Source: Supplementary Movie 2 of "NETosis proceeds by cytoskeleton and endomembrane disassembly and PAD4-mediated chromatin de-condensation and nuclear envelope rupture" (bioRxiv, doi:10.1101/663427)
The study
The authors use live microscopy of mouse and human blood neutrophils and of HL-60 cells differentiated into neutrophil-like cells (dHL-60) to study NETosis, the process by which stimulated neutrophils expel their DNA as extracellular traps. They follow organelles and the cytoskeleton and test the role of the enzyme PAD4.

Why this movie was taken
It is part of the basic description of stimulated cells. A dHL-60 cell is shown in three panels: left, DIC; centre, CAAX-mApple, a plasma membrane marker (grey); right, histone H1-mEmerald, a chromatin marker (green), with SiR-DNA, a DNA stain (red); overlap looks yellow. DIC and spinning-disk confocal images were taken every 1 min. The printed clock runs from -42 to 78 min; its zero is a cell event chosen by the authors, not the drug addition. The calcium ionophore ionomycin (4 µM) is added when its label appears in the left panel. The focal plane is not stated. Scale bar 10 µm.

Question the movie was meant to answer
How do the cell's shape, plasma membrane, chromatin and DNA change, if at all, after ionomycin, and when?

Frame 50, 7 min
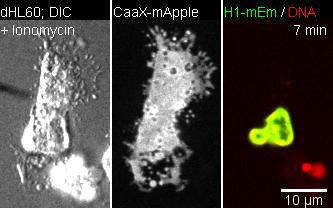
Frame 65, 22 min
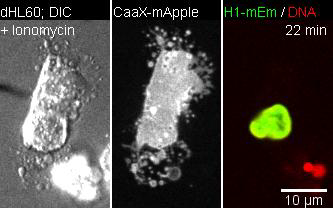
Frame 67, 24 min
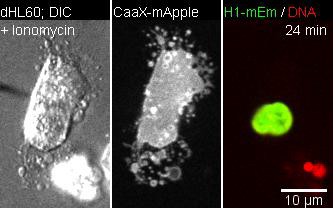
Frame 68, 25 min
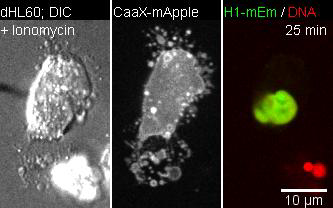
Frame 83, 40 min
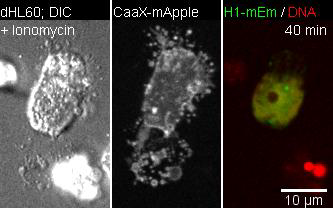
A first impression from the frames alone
Histone H1 reaches the cytoplasm before a measurable spread of DNA. Seen: the nucleus rounds at 23-24 min; at 25 min one flank dims with relatively low H1, and an H1 haze appears rearward without a measurable DNA rise. The chromatin then spreads until 34 min. Established: linker histones exchange rapidly, and PAD4 can citrullinate H1. Inference: a small early opening may pass soluble H1 before the chromatin polymer can move, making H1 an early reporter of envelope failure. H1 saturation before rupture means the true loss may be underestimated.

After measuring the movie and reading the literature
Chromatin protein H1 spreads farther than DNA
In one dying neutrophil-like cell, tagged linker histone H1 fills the rear of the cell within about two minutes and stays there in a stringy pattern with less DNA dye, on average, than the nucleus would give, but chromatin beside the nucleus begins to spread in the same one-minute frame, so a head start for H1 is not shown.

The timing claim does not survive. In the single cell filmed with labelled H1 (1 cell, 1 event), the first frame with a cytoplasmic H1 haze is also the frame in which chromatin at the nuclear edge begins to spread: the area above 10% of nuclear level grows by 13% in both H1 and DNA. Faster or raw images, which could show a shorter lag, are not available.

What is real is the haze. H1, confined to the nucleus until 24 min, fills the cell body at 25-26 min, rising from 0.2 to 8.6 grey levels, 6-9% of the nuclear level. A brighter nucleus one or two minutes earlier gave no haze, and fixed debris did not move. The strand-like pattern lasts for tens of minutes, weakening late, and the paper's Figure 1I shows it at 29 and 75 min.

Does the haze lack DNA? On average the dye rose by 1.2 levels, against 5.1-5.4 if H1 and DNA had travelled together. I simulated video compression: it could create or hide about one level, but would not hide full co-transport. Later the same region reads 9-12, so DNA is detectable there. Against this, the far half of the haze gained about three levels of red in the same frame as H1, roughly 55% of the co-transport value, while the near half lost some. The haze is therefore poorer in DNA than the nucleus, not free of it.

The first reader missed that the CAAX-mApple signal of the cell body collapses with the haze: 60% and 91% of its loss at 25 and 26 min, against 64% and 94% of the H1 rise, perhaps starting a frame earlier. H1 escape thus accompanies a whole-cell change, probably membrane permeabilisation (inference), and is not shown to announce a small early hole.

The simplest reading is that mobile H1 passes the breach and sticks in the cell body while chromatin swells slowly. Mechanism, strand identity and any role of PAD4 are untested. Sparse chromatin threads, refocusing and autofluorescence remain possible.

The paper prints the haze without comment, and already reports that soluble nuclear proteins leak before DNA, which I re-measured in one cell of Movie 18. Figure 2 covers lamin and envelope rupture without H1. The H2B movie could not serve as a control. Proteomics of finished NETs did not find H1, which is compatible only. A new case of a known kind, of modest interest.

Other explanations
1. Haze is thin chromatin with both labels (0.2). For: strands; far-half red gain in the same frame; red climbs to 9-12 by 60-70 min. Against: whole-haze gain about a quarter of expected; near half lost red. A mixture of H1 and sparse DNA is allowed. 
2. Focal change: rounding brings an already H1-positive rear into the plane (0.08). For: DIC shape change, 11 px nuclear shift. Against: cytoplasmic dye background already visible, mean 2.5 to 3.7 while green rose over 50-fold (though it was redistributed between halves). 
3. Tag fragment or autofluorescence of a dying cell (0.07). Free fragment should wash out of a leaky cell, but haze persists; autofluorescence cannot be excluded. 
4. H1 truly escapes minutes before DNA (0.03): no lag at one-minute steps. 
5. Glare or codec alone (0.02): bright nucleus without haze; haze also in Fig. 1I.

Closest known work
Nearest opened paper: the source preprint itself. Same: dHL-60, ionomycin, nuclear proteins (NLS-mCherry, PAD4) leak before DNA, and Fig. 1I shows the H1 haze. Left as new: only the comparison of H1 with DNA in the haze and its persistence, in one cell. 
PMC6138659, Neubert 2018 (opened, targeted passages): chromatin swelling drives envelope rupture, lamin tears as expansion starts; no H1 in those passages. 
PMC2763347, Urban 2009 (opened, targeted passages): core histones are 70% of NET protein; H1, reported on NETs earlier, was not found by mass spectrometry, and blots were inconclusive because H1 antibodies cross-react. Compatible with H1 parting from DNA, not proof; different endpoint. 
PMC7132277 (journal version): tried, not in the open collection, unread. 
PMC9110345 (abstract only): live-cell H1 binding, drug-sensitive, not NETosis. PMC6817590 (abstract only): citrullination and calpain in nuclear decondensation. 
10 searches (38 and none contradicting) found no live comparison of H1 and DNA escape in titles or abstracts.

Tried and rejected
Lag between H1 and DNA at the nuclear edge: none found. Nuclear green:red before rupture: useless, H1 clipped. Low-H1 flank: same gap one frame earlier. H2B control (Movie 13): saturated, debris, no DNA dye. Glare and stage drift: rejected. Codec as sole cause of the DNA shortfall: simulated and rejected. Fine green-red correlation in the haze (0.35-0.92): not used as evidence of DNA, because coding can copy green detail into red. Fibre identity from Movie 8: not settled.

